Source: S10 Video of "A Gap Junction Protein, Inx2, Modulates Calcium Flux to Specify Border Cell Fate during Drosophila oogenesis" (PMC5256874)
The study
The authors work on Drosophila melanogaster oogenesis. They test what the gap junction protein Innexin 2 does in the somatic follicle cells, the epithelial layer that surrounds the germ line cells of an egg chamber, and they film calcium in live, dissected egg chambers.

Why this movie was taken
It is part of a test of where free calcium in follicle cells comes from. The same egg chamber was filmed before treatment (S9 Video) and, here, after 15 min in live imaging medium with 5 µM U-73122, an inhibitor of phospholipase C. Follicle cells express the calcium sensor GCaMP6 (green, brighter when free calcium rises); the Gal4 driver for this movie is not stated (c306-Gal4 or Actin-Gal4). Layout: top left, GCaMP6; top right, transmitted light (Nomarski); bottom left, merge; bottom right, empty. Confocal, one frame every 5 s, printed clock 0 to 385 s, which does not include the incubation. Scale bar 50 µm.

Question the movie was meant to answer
After this treatment, does the GCaMP6 signal in the follicle cells change over time, and if so where and when?

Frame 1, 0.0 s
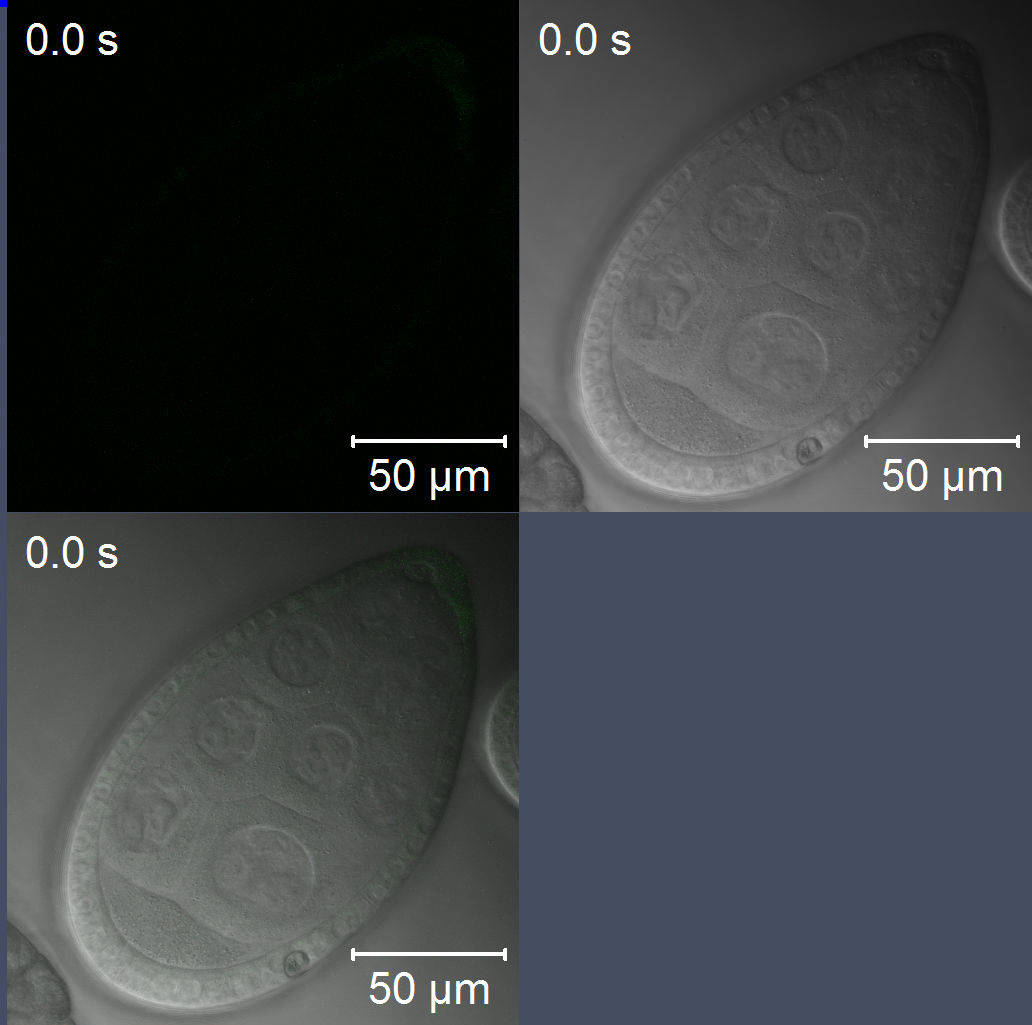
This Drosophila egg chamber is a germline cyst wrapped in a single layer of follicle cells. The nurse cells, recognisable by their large polyploid nuclei, fill most of the chamber and supply the oocyte, whose granular, probably yolk-containing cytoplasm forms a small wedge at the posterior end. The follicle cells are tall around the oocyte and lower over the nurse cells, which, with the small oocyte, suggests about stage 8 to early 9.

In many epithelia, phospholipase C cleaves PIP2 to make IP3, which opens IP3 receptors on the endoplasmic reticulum and releases stored calcium. Gap junctions, built here from innexins such as Innexin 2, can let IP3 or calcium pass to neighbours. The chamber has already spent 15 minutes in U-73122, so the test is whether follicle cells still raise calcium when phospholipase C is inhibited.

At the clock's start the follicle cells look quiet: GCaMP6 is only faintly visible, strongest at the anterior tip and barely above background along the sides, with no brightly lit cell. The anterior bias could reflect higher resting calcium or simply more sensor, since c306-Gal4 favours terminal follicle cells. The intact outline and clear nurse cell nuclei argue against gross damage. One frame cannot tell suppression from a pause between transients.

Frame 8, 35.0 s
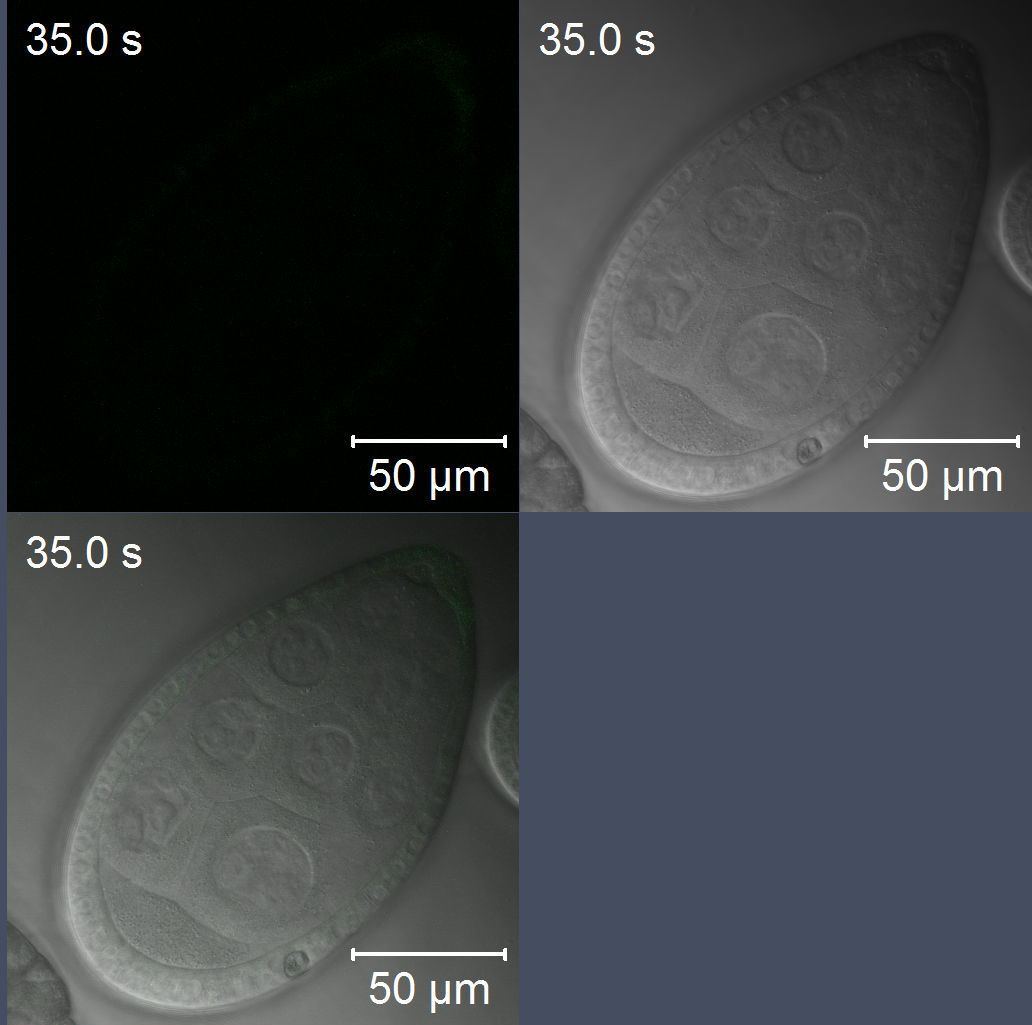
The follicle cells stay quiet through the first 35 s. The faint GCaMP6 signal remains strongest at the anterior tip and barely above background along the sides; no cell flashes, and no brightening passes from one cell to the next. The steadiness of the anterior glow fits a fixed difference in sensor level or resting calcium better than a transient caught midway at the start.

In other epithelia, IP3-driven calcium transients commonly last from several seconds to a minute or so, so sampling every 5 s should catch most of them, though not very brief or very dim ones. The silence is what one would expect if phospholipase C inhibition has cut IP3 supply and left the stores closed, but 35 s is still short enough to be a gap between infrequent transients. The follicular layer and nurse cell nuclei keep their form, so the quiet does not come with visible collapse of the chamber.

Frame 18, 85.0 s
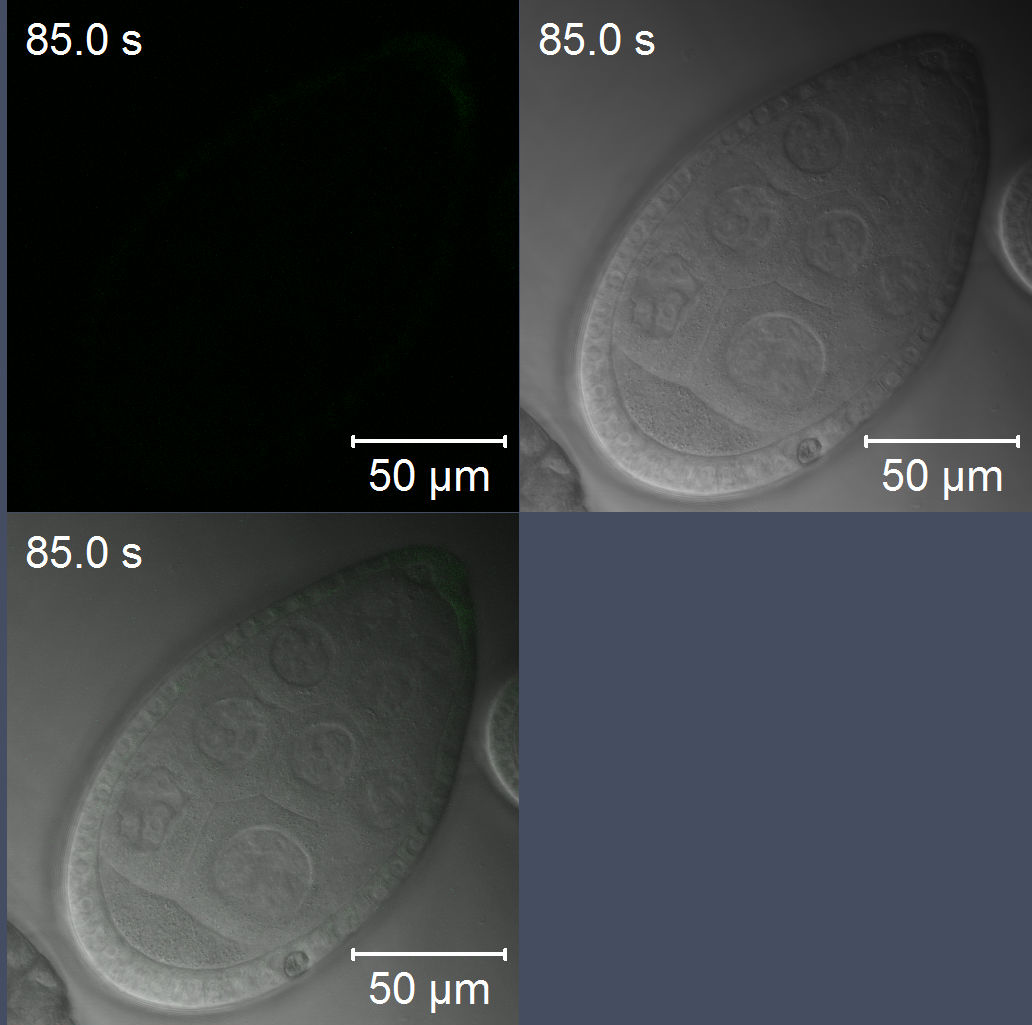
The follicle cells remain quiet through 85 s: no cell lights up and no wave crosses the layer. GCaMP6 at the anterior tip stays faint and steady, which further supports a fixed difference in sensor level or resting calcium there. The recording of this chamber before treatment (S9 Video) gives the silence some weight: there, one group of anterior follicle cells was brightly lit for about the first 60 s and another cell on the anterior flank flashed at about 75 to 80 s. The present quiet fits too little IP3 to open the endoplasmic reticulum stores. The untreated cells also paused for more than a minute between flashes, however, so slow spontaneous activity could still leave a gap this long.

In the germline, one nurse cell nucleus near the side of the chamber has come into clearer view, and the contents of other nurse cell nuclei change too, while the nearby follicle cells hardly change. The nurse cells are therefore probably shifting inside a layer that stays in the optical section, so loss of focus does not readily explain the silence of the follicle cells.

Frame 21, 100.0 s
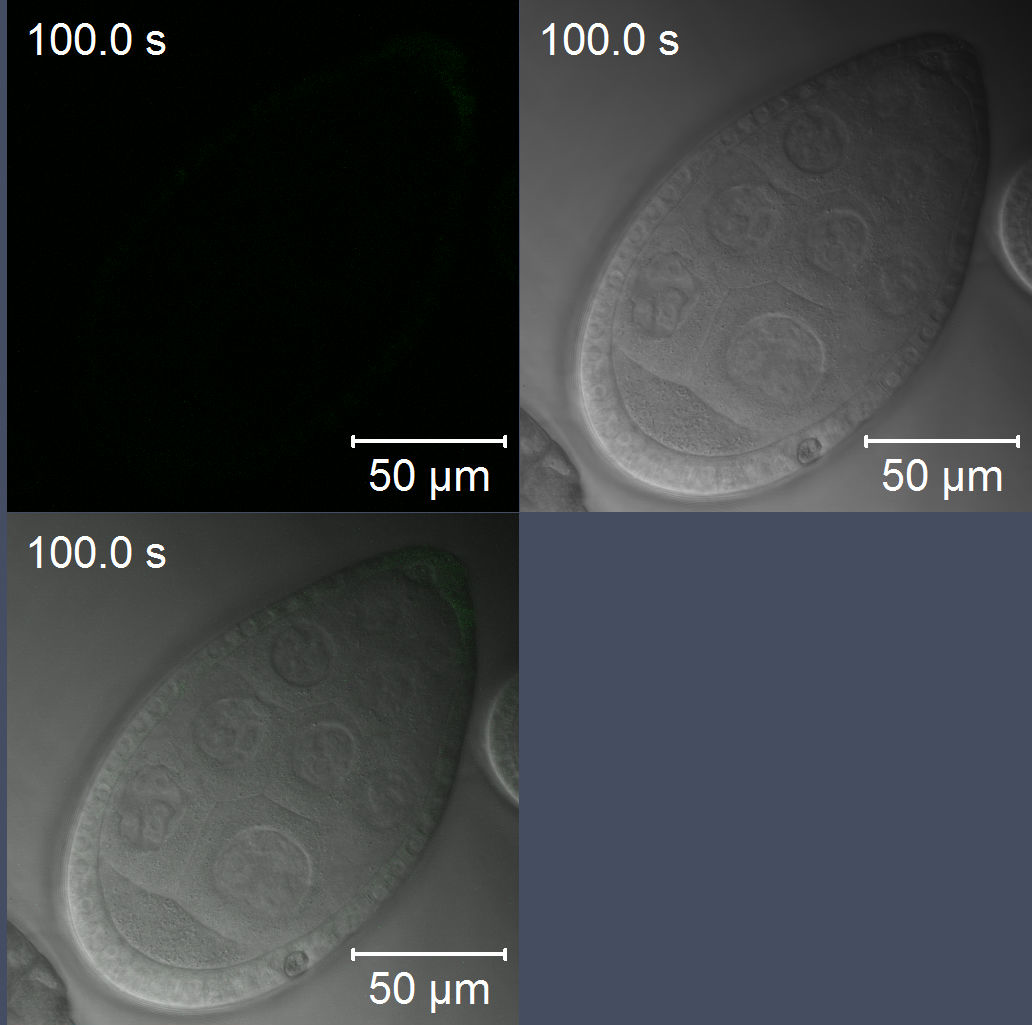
The follicle cells do not visibly change between 85 and 100 s. At each 5 s step GCaMP6 stays faint at the anterior tip and fainter along the sides, with differences no larger than frame-to-frame noise, so there is no sign of a slow calcium rise building up either.

The follicle cells along the sides of the chamber carry a weak signal that follows the cell layer. This suggests that at least some of them express the sensor, although autofluorescence could contribute. If so, a large calcium rise there should be visible, and their silence probably reflects low free calcium rather than missing GCaMP6. Small rises close to the detection limit could still be missed. Continued quiet remains compatible with too little IP3 reaching the endoplasmic reticulum, but it does not by itself identify phospholipase C as the cause. The nurse cells and oocyte keep their form.

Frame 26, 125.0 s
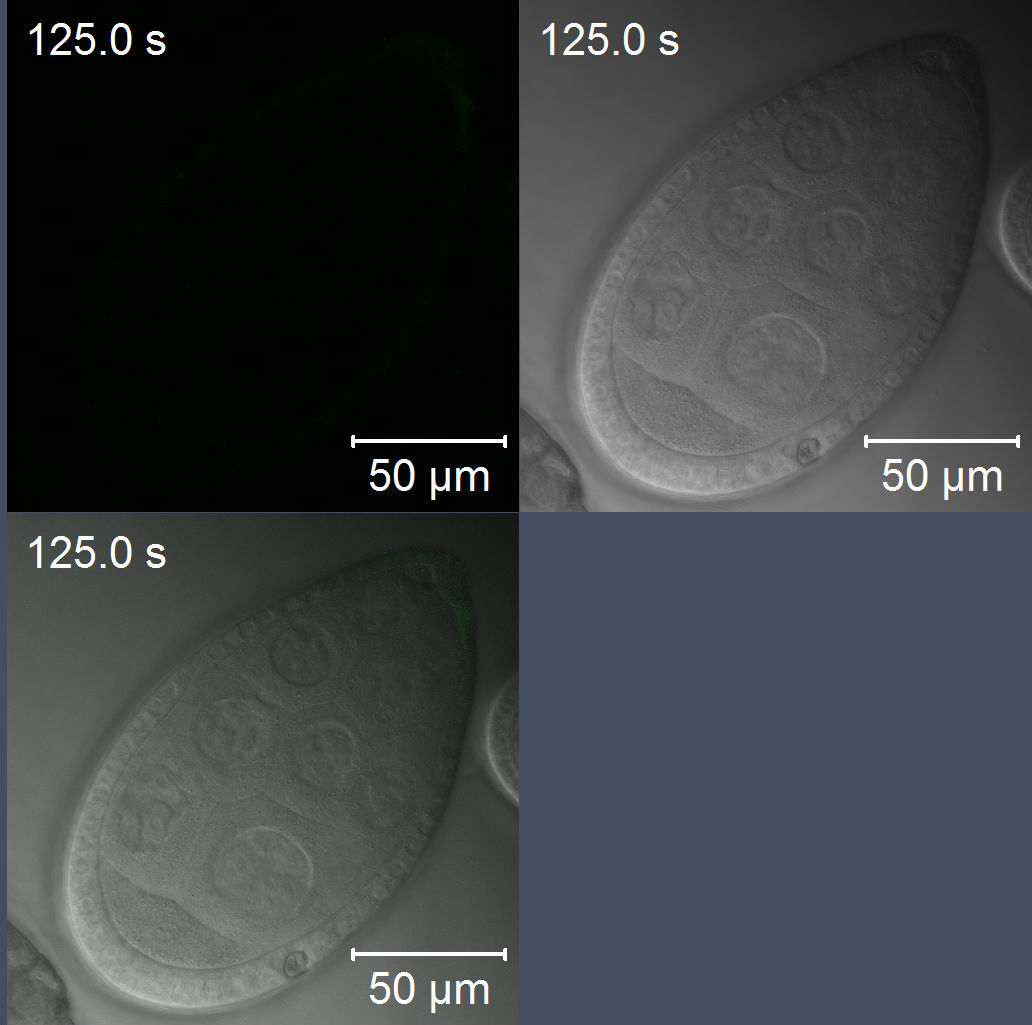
The follicle cells show no calcium flash or wave from 100 to 125 s. GCaMP6 remains faint at the anterior tip and fainter along the sides. One small patch at the posterior end of the anterior glow, on the flank facing the neighbouring chamber, becomes roughly 15 to 20% brighter, while the rest of the anterior signal stays level. This is far smaller and slower than the flashes of the same chamber before treatment, and could be a slight resting rise or a cell edging into the optical section.

In other cells, U-73122 can act off target, releasing calcium from internal stores in some and blocking calcium entry in others (PMC1888687). The follicle cells show no widespread sustained high signal, which argues against a large leak during this interval, although one could have come and gone during the 15-minute incubation. If their stores have emptied, the cells would be quiet for a reason other than low IP3, and this movie alone cannot rule that out.

In the germline, the nurse cell borders and nuclear contents change slightly while the nuclei keep their places and the follicular layer hardly alters, which points to small movements within the nurse cells.

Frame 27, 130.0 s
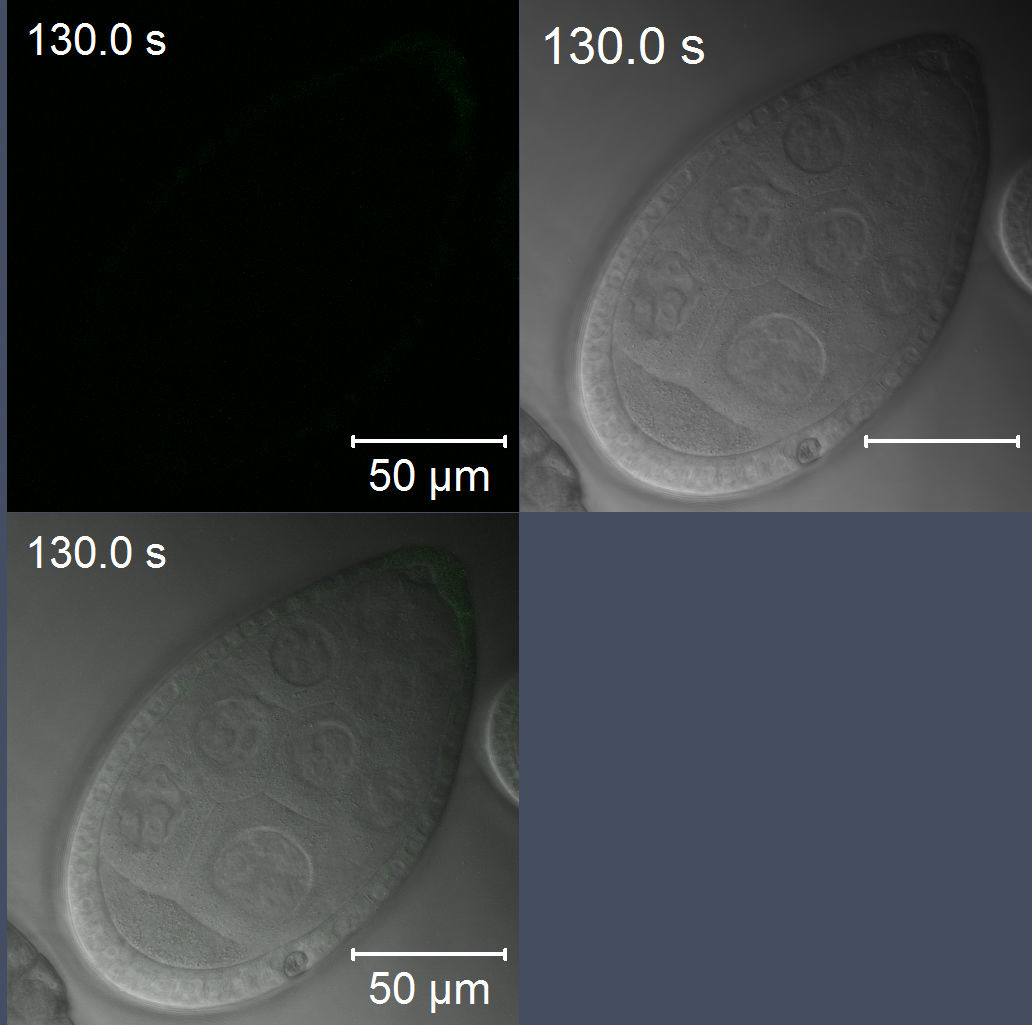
The follicle cells do not visibly change between 125 and 130 s. GCaMP6 stays faint at the anterior tip and barely detectable along the sides, with differences no larger than frame-to-frame flicker, so this step adds only a little more time without a calcium transient.

One feature of the follicular layer bears on this quiet. Near the posterior end, beside the tall cells, a dark-rimmed, refractile round body about 8 µm across sits in the layer and keeps its place and form. It is possibly a dying or damaged cell, though transmitted light alone cannot identify it. In other epithelia, fresh wounds can set off calcium rises that travel to neighbours through gap junctions (PMC3629559). No such rise is seen around this body, but that is poor evidence for a drug effect: a similar refractile cell already sits at the matching place before treatment (S9 Video), and no flash occurs around it there either.

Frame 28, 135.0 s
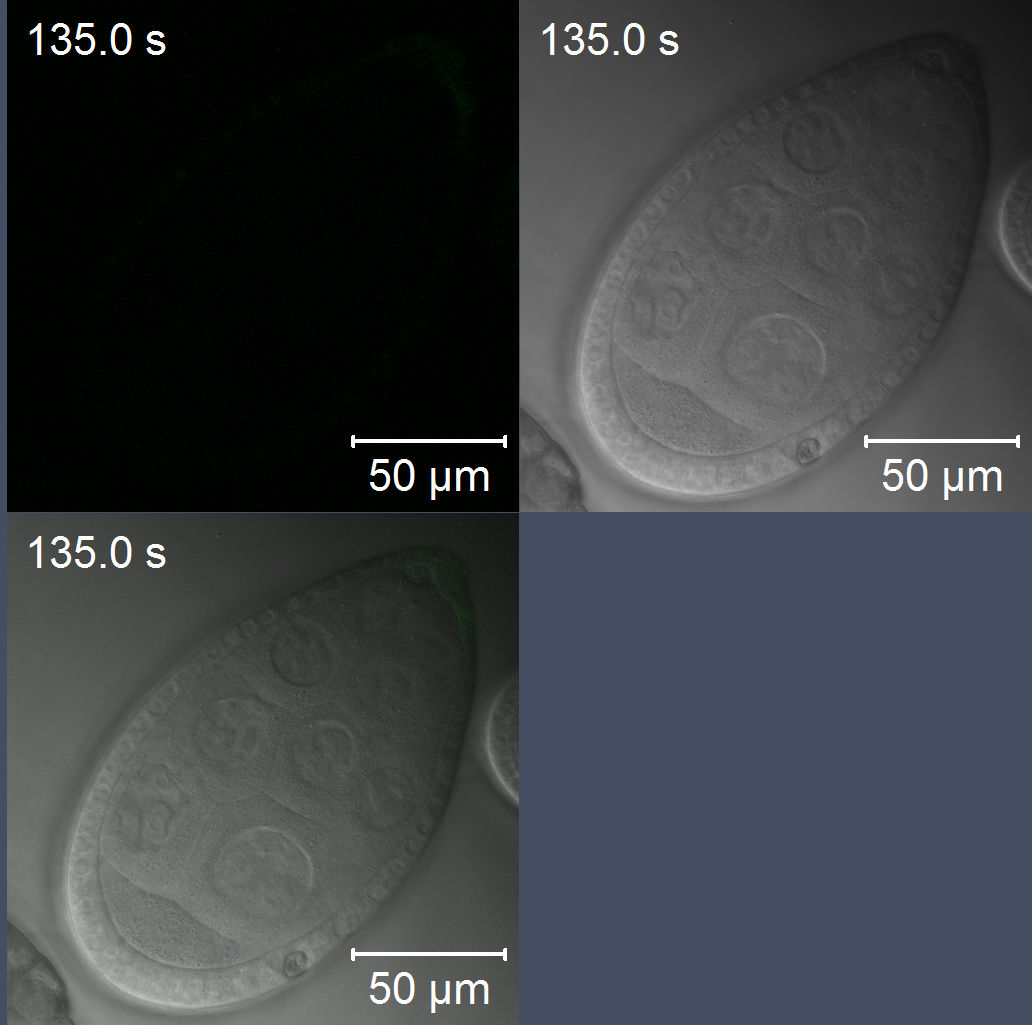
The follicle cells do not visibly change between 130 and 135 s: GCaMP6 stays faint at the anterior tip and fainter along the sides, and no cell starts a calcium rise. One more 5 s step without a transient adds little to the case for blocked IP3 production.

The silence does not carry equal weight around the chamber. The tall follicle cells around the oocyte show almost no GCaMP6 signal, so their quiet could mean low calcium or too little sensor, whereas the anterior cells clearly give signal and would probably reveal a large rise. In other work c306-Gal4 is active in terminal follicle cells at both ends, so the dim posterior fits the driver explanation offered at the start only if expression or resting calcium is lower there. The nurse cells, oocyte and refractile body in the follicular layer keep their form.

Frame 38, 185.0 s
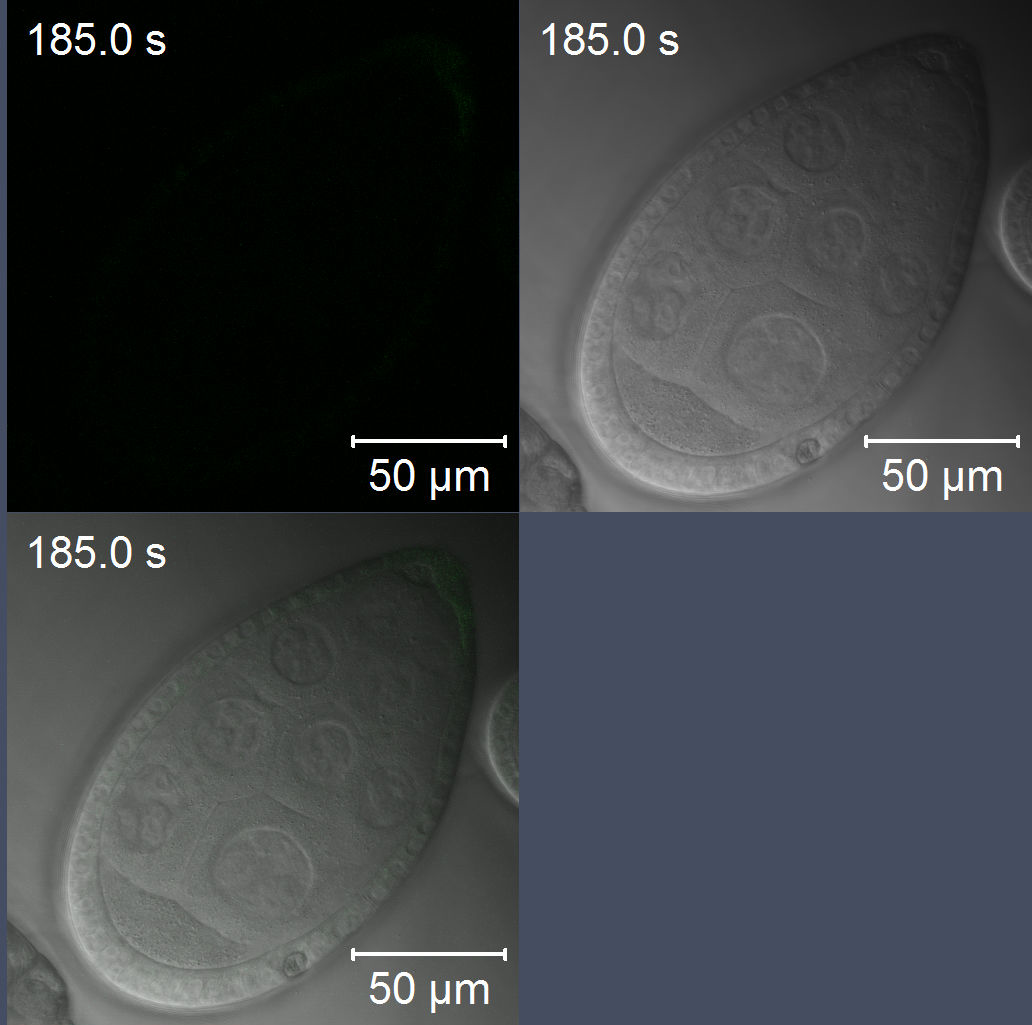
The follicle cells stay quiet from 135 to 185 s, so the silence now covers nearly half of the recording. GCaMP6 remains faint at the anterior tip and barely above background along the sides; no cell flashes and no brightening spreads to its neighbours.

The optical section cuts the follicular layer only around its rim, so isolated transients in cells above or below it would probably be missed. A broad wave carried through gap junctions should still cross the rim. Before treatment (S9 Video), however, flashes in this chamber stayed within a few anterior cells rather than sweeping the layer, so it is the absence of such local anterior flashes that matters here. That fits too little IP3 to open the endoplasmic reticulum stores, though emptied stores or naturally rare activity would look the same.

In the germline, the nurse cell nucleus nearest the oocyte on one side is lobed at both 135 and 185 s, and its lobes change only modestly. The nearby follicle cells keep almost the same appearance, so the change probably lies in the nucleus or the cytoplasm around it. In other work, dynein-driven microtubules carry bulk cytoplasm through nurse cells at about these stages (PMC8896832), which could nudge or turn nuclei.

